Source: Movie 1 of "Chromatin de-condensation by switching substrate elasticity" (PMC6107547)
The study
The authors move human SW480 colorectal cancer cells back and forth between stiff glass and a soft polyelectrolyte film (about 20 kPa, called E20), and examine survival, shape, motility and chromatin after successive rounds.

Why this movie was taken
It appears to be the stiff-substrate control, untreated cells repeatedly reseeded on glass only (third seeding); the file's caption says only "Movie 1", but the text cites it for glass. Filming began after 24 h of culture, with an image every 15 min for 20 h; the printed clock runs from 00:00 to 20:00 h. Left panel: phase contrast with DNA stained by Hoechst 33342 ("H42", blue). Right panel ("Cells tracking"): the same field showing the nuclear stain in grey; nuclei followed by the software are overlaid in arbitrary colours, with coloured lines for their paths. Uncoloured nuclei are not displayed as tracks; cells that died were excluded from the analysis. Scale bar 100 µm.

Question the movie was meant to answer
How do these cells move and does their shape change over 20 h on a rigid substrate?

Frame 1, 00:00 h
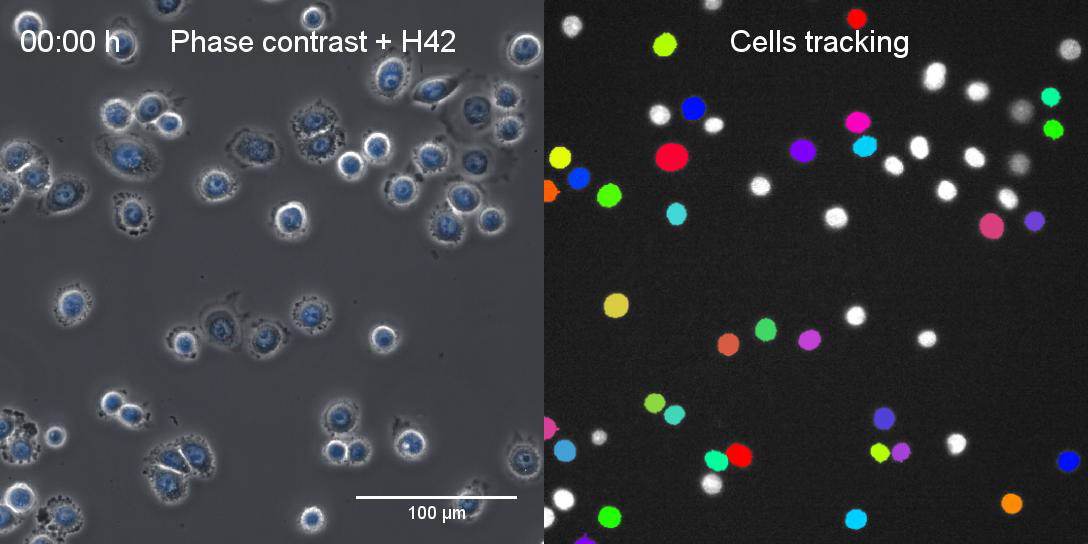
SW480 cells are an epithelial-derived colorectal cancer line that grips a rigid surface through integrin adhesions. On glass, those adhesions can bear high tension, so actomyosin usually flattens the cell and, through cytoskeletal links to the nuclear envelope, the nucleus too. Crawling needs protrusion, new adhesion, contraction and rear release to be coordinated along one axis. A cell that is spread without a clear front tends to jostle in place. This control asks how cells kept on glass through a third seeding move and hold their shape, with Hoechst-labelled DNA serving as the position marker for each cell.

After 24 h of culture the population is sparse and unevenly spread. Some cells are flattened, with broad, phase-dark, ruffled or granular margins around large oval nuclei, so they have evidently built adhesions. Others remain compact and phase-bright, with smaller nuclei; these are probably weakly attached, though rounding for mitosis or early death could look the same. Few cells are elongated, and most show no obvious leading edge. Several sit in pairs or small clusters with closely apposed borders, which may reflect cell–cell adhesion or recent division. No paths exist yet, so motility cannot be judged, and the untracked nuclei cannot be assumed dead.

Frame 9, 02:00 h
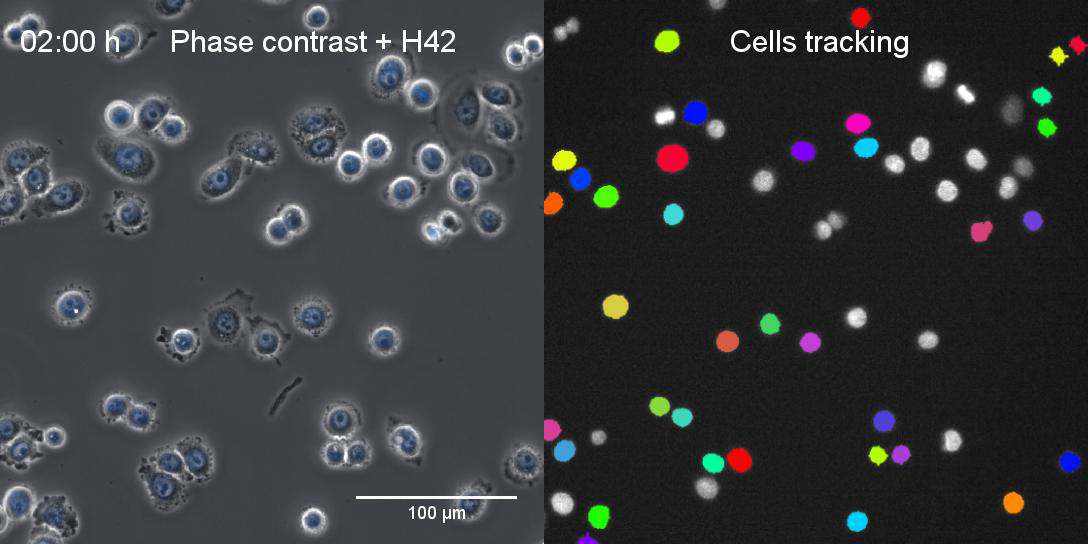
The population is proliferating while its interphase cells stay almost in place. A rounded cell in the open middle aligns its condensed chromosomes into a plate by 01:00. By 01:15 it has separated them and pinched into two, and the daughters' chromatin then spreads out again while they remain a compact pair. Two more cells, at the upper corners, also give rise to pairs. Near the upper right, a spread, elongated cell rounds up and shows a plate by 01:45, as expected when mitotic cells dismantle most adhesions and stiffen their cortex. Another plate has formed at the upper left by 02:00. Some of the bright, round cells I called probably weakly attached were therefore entering mitosis.

In the right-hand cluster, one cell rounds by 01:15 and its chromatin becomes more compact by 01:30. At 02:00 it pinches into two lobes, but all the clear Hoechst signal lies in one of them. A furrow has apparently closed beside the chromosomes instead of between two sets, so a failed mitosis fits better than death. Most other nuclei shift by only a few micrometres, less than their own diameter, while their margins keep ruffling. This suggests protrusion without a stable front.

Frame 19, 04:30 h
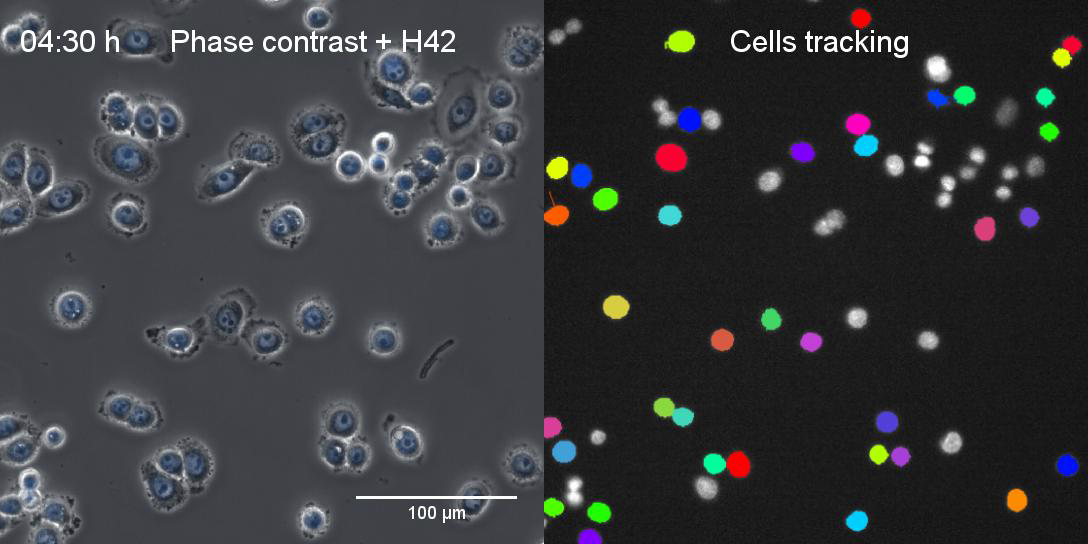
A wave of mitosis passes through the right-hand cluster, and cell movement stays minimal. Four of its rounded cells align chromosomes into plates and separate them one after another between about 03:30 and 04:15, so these cells were in or entering mitosis and not poorly attached. The daughters that separated first already show dark, ruffled margins by 04:00–04:30, suggesting quick rebuilding of adhesions on glass. The two plates seen at 02:00 have also divided. At the upper right, one of the daughters flattens and stretches along a larger neighbour by 03:15.

Not every cut lasts. The cell that had squeezed off a lobe without clear Hoechst signal takes it back by 02:45 and re-spreads with one nuclear mass, so that furrow regressed. The central pair from the 01:15 division shares one ruffled outline around two touching nuclei by about 03:00, so its furrow probably regressed too, though tight re-apposition is possible. At the lower left, two neighbouring cells divide side by side. Their chromatin overlaps at 03:45 and looks multipolar, but by 04:00–04:30 the larger cell holds two simple masses, as in an ordinary bipolar division.

Most interphase nuclei barely shift and their paths remain tiny; the larger displacements come mainly from chromosome separation and re-spreading.

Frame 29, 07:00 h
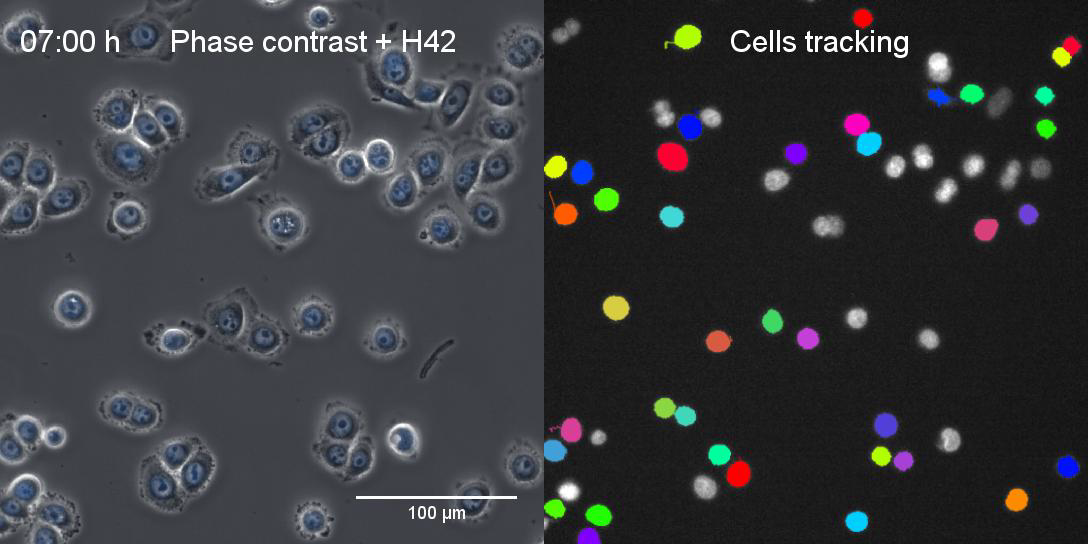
The mitotic wave ends mostly in failed cytokinesis. In the right-hand cluster, all four pairs formed between 03:30 and 04:15 come back together: the two earliest share one flattened outline around two touching nuclei by 05:15–05:30, the bright, still rounded pair joins by 06:15, and the last by about 06:45. The upper-left pair does the same by 05:00, and at the lower left two chromatin masses end up inside one round cell by 05:30. Furrow regression roughly 1.5–2.75 h after chromosome separation fits this best: the ring constricts, but the bridge between daughters probably never completes abscission, so the cells become binucleate as their chromatin decondenses and their margins flatten and ruffle. The upper-right sisters, by contrast, stay apart. I see no clear new metaphase plate.

Such frequent failure is unexpected: in earlier work, 185 of 212 mitotic SW480 cells on glass completed mitosis during 2.5 h of filming (PMC3805547). Ploidy errors, or stress from Hoechst illumination, might contribute, but neither is tested here.

Movement remains local: two neighbours at the left edge slide past each other between 06:30 and 07:00, one by nearly 10 µm. Near the lower right, a cell withdraws its dark tail and rounds up; this may be mitotic entry, but its chromatin is not yet clearly condensed, so detachment is possible.

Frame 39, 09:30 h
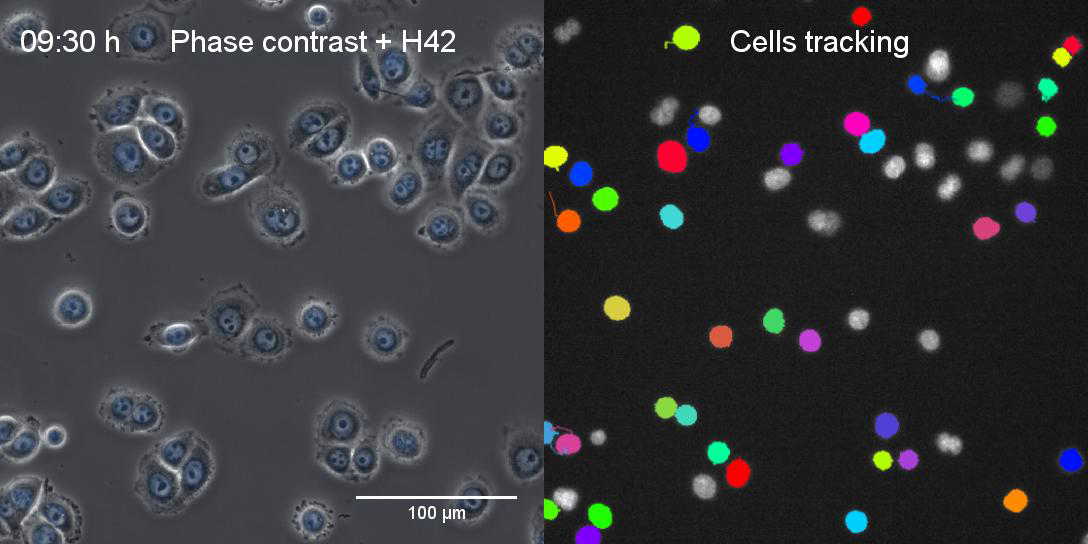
Division continues at a low rate and again ends in one outline. The cell that rounded at the lower right was entering mitosis: its chromatin condenses by 07:30 and separates by 08:15 as the cell pinches. By 09:00–09:30 the chromatin is dimmer and the cell has flattened, with ruffled margins around two touching nuclei and no visible border between them, so this is probably another regressed furrow.

The central binucleate cell also spreads and extends until it meets the pair above it, yet its nuclei hardly move: protrusion enlarges its footprint without carrying the cell body along.

The upper-right sisters from the 02:15 division stayed apart, but they are not fully free of each other. One of them pulls back from its elongated shape around 09:15, and its nucleus slides about 15 µm around a larger cell over the interval, mostly after 09:00. The move reveals a thin, straight strand still joining it to its sister, seven hours after they pinched. This is probably a persistent intercellular bridge, although a retraction fibre is possible.

At the left edge, two cells rotate around each other and exchange positions; shared contacts probably guide such moves. Many isolated cells stay compact and nearly stationary, suggesting that they lack a sustained front, although one at the right edge has begun to flatten and spread.

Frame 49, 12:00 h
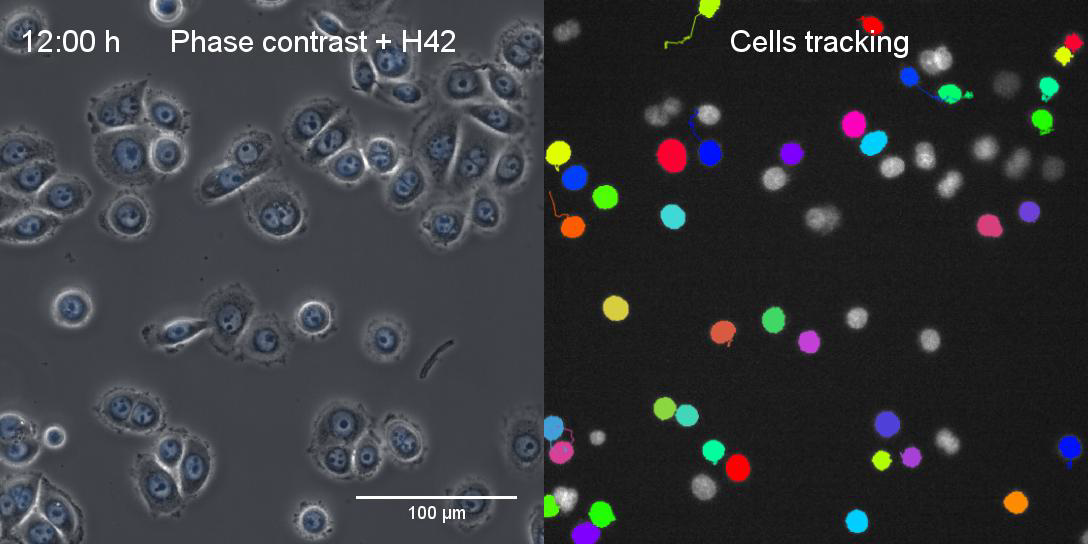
The population is mainly in interphase now, with no clear plate or new daughter pair, and on glass it changes shape more than position. In the right-hand cluster, cells broaden and press together along straighter borders. This probably reflects maturing adhesions and cell–cell contacts, and the nuclei there shift only a few micrometres.

One cell does enter mitosis. At the top, a flat, spread cell pulls in its margins at 11:45 and is round and phase-bright by 12:00, its nucleus having moved about 20 µm. Its nucleolus has gone and its Hoechst signal has become brighter in a smaller area, so the jump comes from mitotic retraction and not from crawling. Nearby, a round cell does the opposite, flattening and elongating toward the upper-right cluster by 12:00. In the upper-left cluster, one cell rounds over about an hour and its nucleus slides roughly 10 µm along its neighbour, without visible chromatin condensation.

The isolated cell at the right edge is an exception to the general lack of direction. It has spread a broad lamella on one side, and its nucleus shifts 8–9 µm toward that side, which suggests slow crawling behind a front.

The central and lower-right cells still hold touching paired nuclei in one outline, strengthening the failed-cytokinesis reading.

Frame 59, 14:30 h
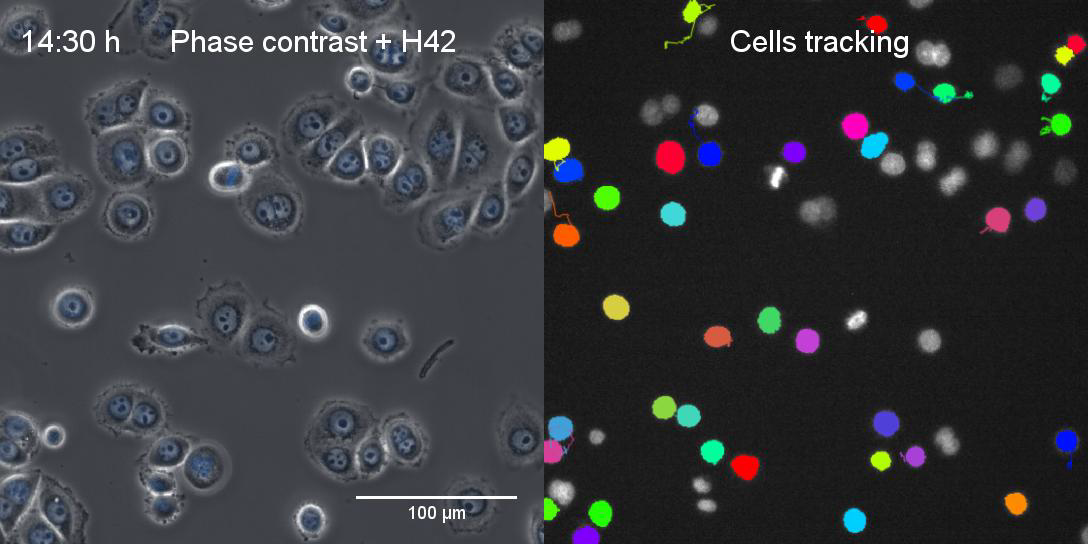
Mitosis picks up again, and the first clear death appears beside a dividing cell. In the lower-left cluster, a spread cell rounds and already shows a plate at 13:15. It separates its chromosomes by 14:00, and the daughters are compact but ruffled by 14:30. Its neighbour rounds at the same time with condensed chromatin, but I never see the chromatin separate. Between 14:00 and 14:30 this cell swells from about 19 to 25 µm across, loses its bright halo and ruffles, and is left as a pale disc with hazy, granular Hoechst signal. A swelling, lytic death fits better than re-spreading, possibly after a stalled mitosis, and the trigger is unknown.

The isolated round cell right of centre forms a plate by 13:30 and still has not separated it at 14:30, possibly awaiting full spindle attachment. Farther up, an elongated cell spread at 14:00 is round with a plate at 14:30.

The top cell completes its mitosis: it pinches near 12:45 and re-spreads from 13:15 as two nuclei, with a border visible between them by 14:00. In the upper-right cluster, the sister still joined by the thin strand rounds up without visible condensation, while the newly elongated cell above it stays elongated. Most interphase nuclei barely move.

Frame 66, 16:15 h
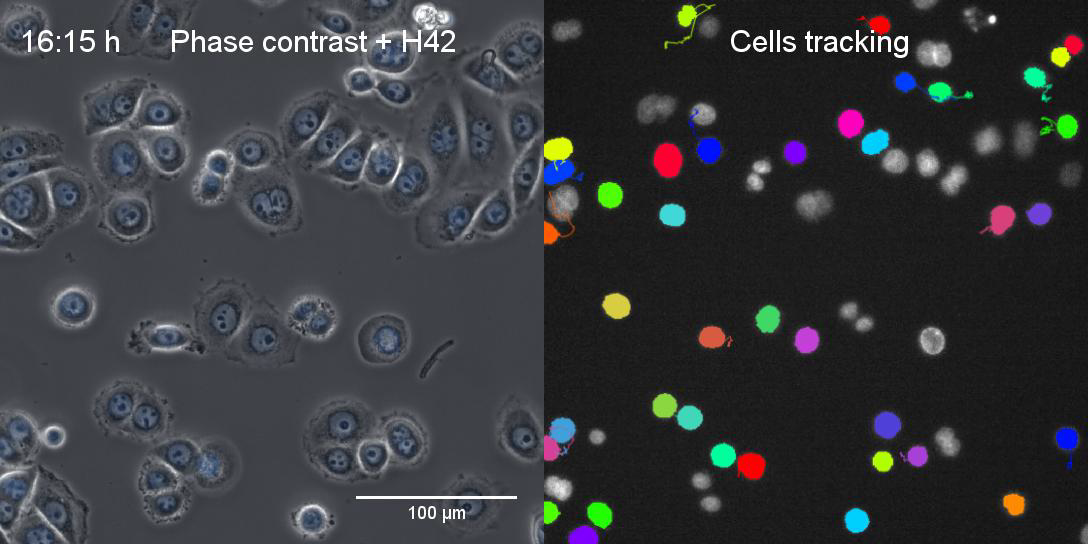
Two different kinds of death now change cell shape. In the upper-right cluster, a flat cell still spread at 14:45 has contracted into a bright, blebbing body by 15:00. Its chromatin then breaks into clumps, one of them very intense by 16:15, while the body shifts to the top edge. Blebbing with nuclear fragmentation fits apoptosis; the trigger is unknown. Its neighbour spreads toward the vacated space and its nucleus follows by roughly 10 µm, probably because lost contact frees that edge to protrude. The isolated cell to the lower right swells instead. It smooths its ruffles by 15:30 and widens into a thin, low-contrast disc, while its nucleus grows from about 15 to 17 µm, loses its nucleolus and becomes granular. Its total Hoechst signal rises by about half while other nuclei stay steady, as expected if the membrane becomes leaky to dye. This looks like a lytic death, as in the pale lower-left cell.

Both waiting plates resolve. The cell right of centre separates its chromosomes by 14:45, more than an hour after alignment, and pinches by 15:00, but by 15:45 its two nuclei lie in one ruffled outline, so this furrow probably regressed. The cell farther up separates by 15:30, and its daughters are still compact.

At the left edge, a large cell with paired nuclei pushes into the field and displaces a neighbour by about 10 µm. Most other nuclei barely move.

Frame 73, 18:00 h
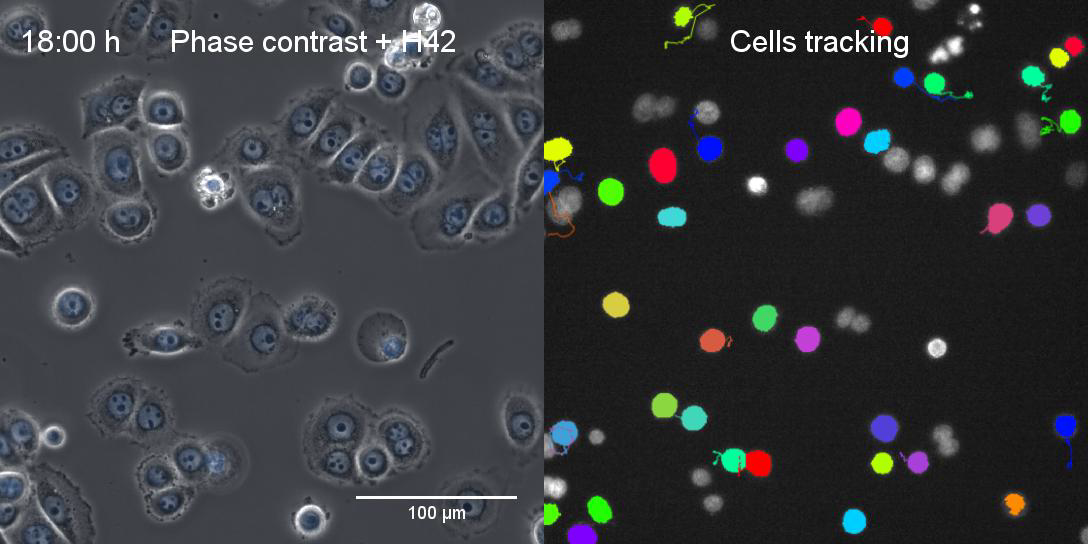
Failed division is now followed by death. The compact daughters upper centre, separated by 15:30, bring their chromatin masses together under one rounded outline by 16:30–16:45, so their furrow probably regressed. The fused cell is still smooth at 17:30, but at 17:45 it is a mass of blebs with its chromatin collapsed into one intense body. This fits apoptosis about two hours after faulty mitosis, although the order alone does not prove cause.

The swollen cell to the lower right completes its lytic change. Its nucleus is pushed to one side by 16:30 and shrinks steadily, from about 17 to 13 µm across by 18:00, becoming brighter while the cell remains a flat disc some 30 µm wide. That is pyknosis without blebbing.

At the top, a large binucleate cell enters mitosis: both nuclei condense together by 16:45 and merge into a single plate with a side arm by 17:00–17:30. By 18:00 they have split into two large masses as the cell elongates. Binucleate cells elsewhere can likewise make bipolar divisions (PMC5355243); the side arm suggests that some chromosomes were misaligned.

Right of centre, the binucleate cell flattens against its neighbour. The isolated right-edge cell moves almost 8 µm along the same line as before, so directed crawling occurs but is rare; other nuclei barely move.

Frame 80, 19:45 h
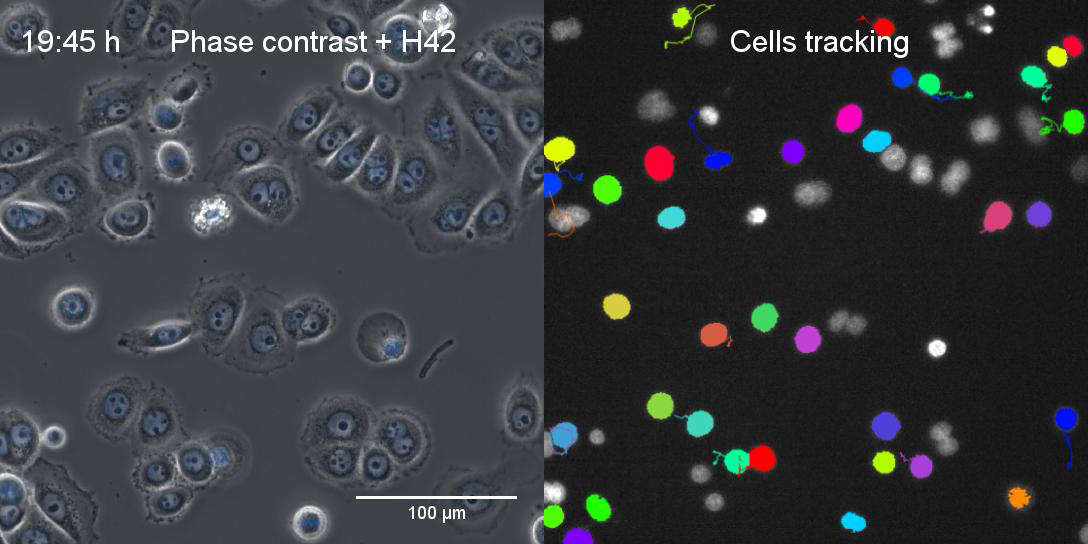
Mitotic errors on glass now include divisions in which the cytoplasm is cut but the chromosomes do not separate. In the upper-left cluster, a rounded cell condenses its chromatin by 18:15 and forms a plate by 18:30. At 19:00 the cell pinches, but the bright chromatin stays as one mass in one half. The other half, with no more than a faint speck of Hoechst signal, flattens into a small ruffled body by 19:45. It is probably an almost anucleate cytoplast, cut off by a furrow misplaced relative to the chromosomes. Its neighbour follows a similar course: it rounds by 18:30, constricts at 19:15 with the chromatin lying as one mass on one side of the constriction, then relaxes to a single body by 19:45. This resembles the aborted division early in the movie, when a lobe without clear Hoechst signal was taken back.

At the top, the dividing binucleate cell forms two rounded halves by 18:30, each with its own chromatin mass. By 19:30 these have merged into one large, flattening cell with two big nuclei side by side, so its furrow also regressed and it remains binucleate. The blebbing cell upper centre shifts almost 20 µm between 19:30 and 19:45, probably drifting after losing adhesion. Most living interphase nuclei still barely move, even where margins keep protruding.

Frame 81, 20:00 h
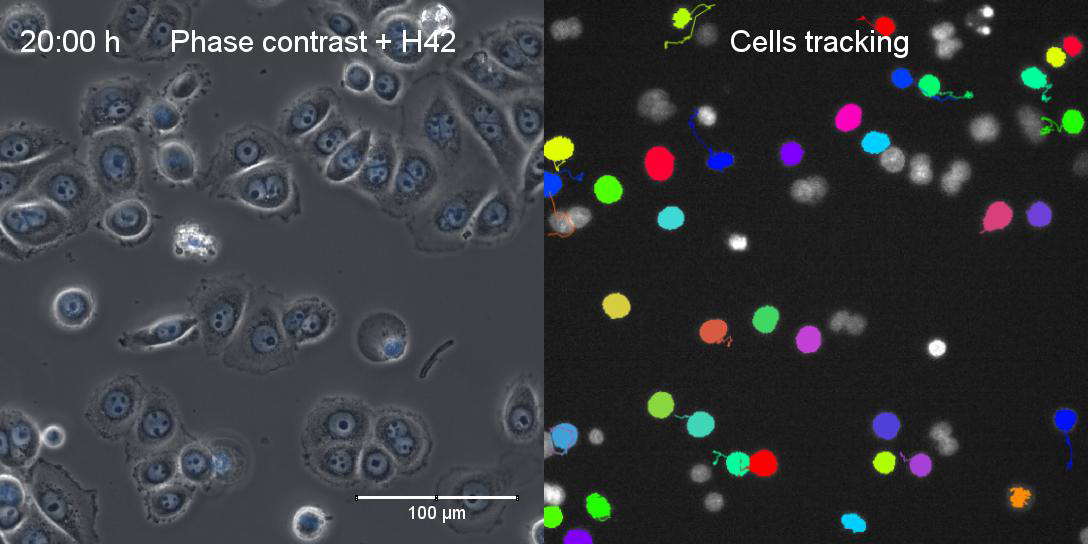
Over the full 20 h on glass, living cells have remodelled their edges continually but travelled little. Even in this last interval, the upper-centre binucleate cell pushes out a ruffled margin at its lower edge while its paired nuclei shift only a few micrometres. Protrusion without sustained polarity remains the likely explanation.

In the upper-left cluster, the nearly DNA-free body is still attached and ruffled, which supports a cytoplast. Its chromatin-bearing sister also flattens. The neighbouring cell that constricted and relaxed loses some of its halo and broadens as its chromatin stays one diffuse mass, so it is probably leaving mitosis undivided.

The apoptotic cell moves about another 20 µm, as expected of a detached body drifting and not crawling.

Of 29 nuclei that could be followed for at least 15 h, 21 end within about 15 µm, roughly a nuclear diameter, of their start; the median is 8.5 µm. Five exceed 20 µm. Four of these lie in clusters: the two upper-right sisters that were joined by a strand, a cell displaced at the left edge, and an upper-left cell that slid along its neighbour before entering mitosis. The fifth, isolated at the right edge, moved about 26 µm with its broad margin in front, the nearest thing here to polarised crawling.

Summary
SW480 cells on glass remodel their adhesions and actomyosin cortex repeatedly, but rarely coordinate these into crawling. At 00:00 the population mixes ruffled, flattened cells with compact, phase-bright ones. Mitotic waves account for much early shape change: from about 01:00 to 04:30, and again around 13:15–15:30, cells round up, align chromosomes, pinch and re-spread. Most of these divisions do not last. About a dozen pairs return to one outline around two nuclei, typically within three hours of chromosome separation, including all four in the right-hand cluster by 06:45. Only a few clearly stay apart, and one of these remains joined by a thin strand for hours. Between the waves, cells broaden and press together along straighter borders. Two kinds of death appear later: swelling and lysis at the lower left by 14:30 and in an isolated cell from 15:30, and blebbing with chromatin collapse from 15:00 and at 17:45. Near the end, chromosomes fail to separate although furrows form. Throughout, most interphase nuclei stay near their origin despite active margins, probably because protrusion lacks a stable front.

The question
The movie answers the question partly. Motility is low: of 29 nuclei followed for at least 15 h, the median net displacement is 8.5 µm and 21 end within about 15 µm of their start. Four of the five that exceed 20 µm lie in clusters, where neighbours rearrange or divide; the fifth is an isolated right-edge cell that moves 26 µm with a broad margin in front. Shape does change. By 12:00 and 20:00 many compact cells are broader, clustered cells are polygonal or elongated, and the displayed nuclear areas have grown by a median of about a third. Mitotic rounding is reversible, and at least one isolated cell at the left stays round throughout. I see no general switch to a polarised, migratory shape. Many nuclei have no displayed path, much broadening follows binucleation, and without a matched soft-film comparison this field cannot assign the behaviour to stiffness.

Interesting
First, cytokinesis fails in most divisions, and one fused cell dies about an hour after its chromatin masses rejoin. In earlier work, 185 of 212 mitotic SW480 cells on glass completed mitosis within 2.5 h (PMC3805547), although a short film could miss late regression. Hoechst dyes are reported to be phototoxic, and a far-red Hoechst dye under light obstructs segregation and cytokinesis (PMC10509460). I am confident of binucleation, but not of its cause or its link to death. A label-free phase movie, fewer exposures, and membrane and tubulin reporters would test this.

Second, furrows form without chromosome separation. One cell takes back a lobe with no clear Hoechst signal by 02:45; the upper-left division at 19:00 leaves an attached, ruffled body with at most a faint speck of Hoechst. It may be a cytoplast that can protrude without a nucleus. I am moderately confident; confocal DNA, membrane and spindle imaging would test this.

Third, the isolated lower-right cell and a lower-left cell swell into pale discs without blebbing, and the isolated cell's Hoechst signal rises by about half as it swells. This is probably lytic death, unlike the apoptotic cells. Propidium iodide, annexin V and caspase reporters, with death-pathway inhibitors, would distinguish these.

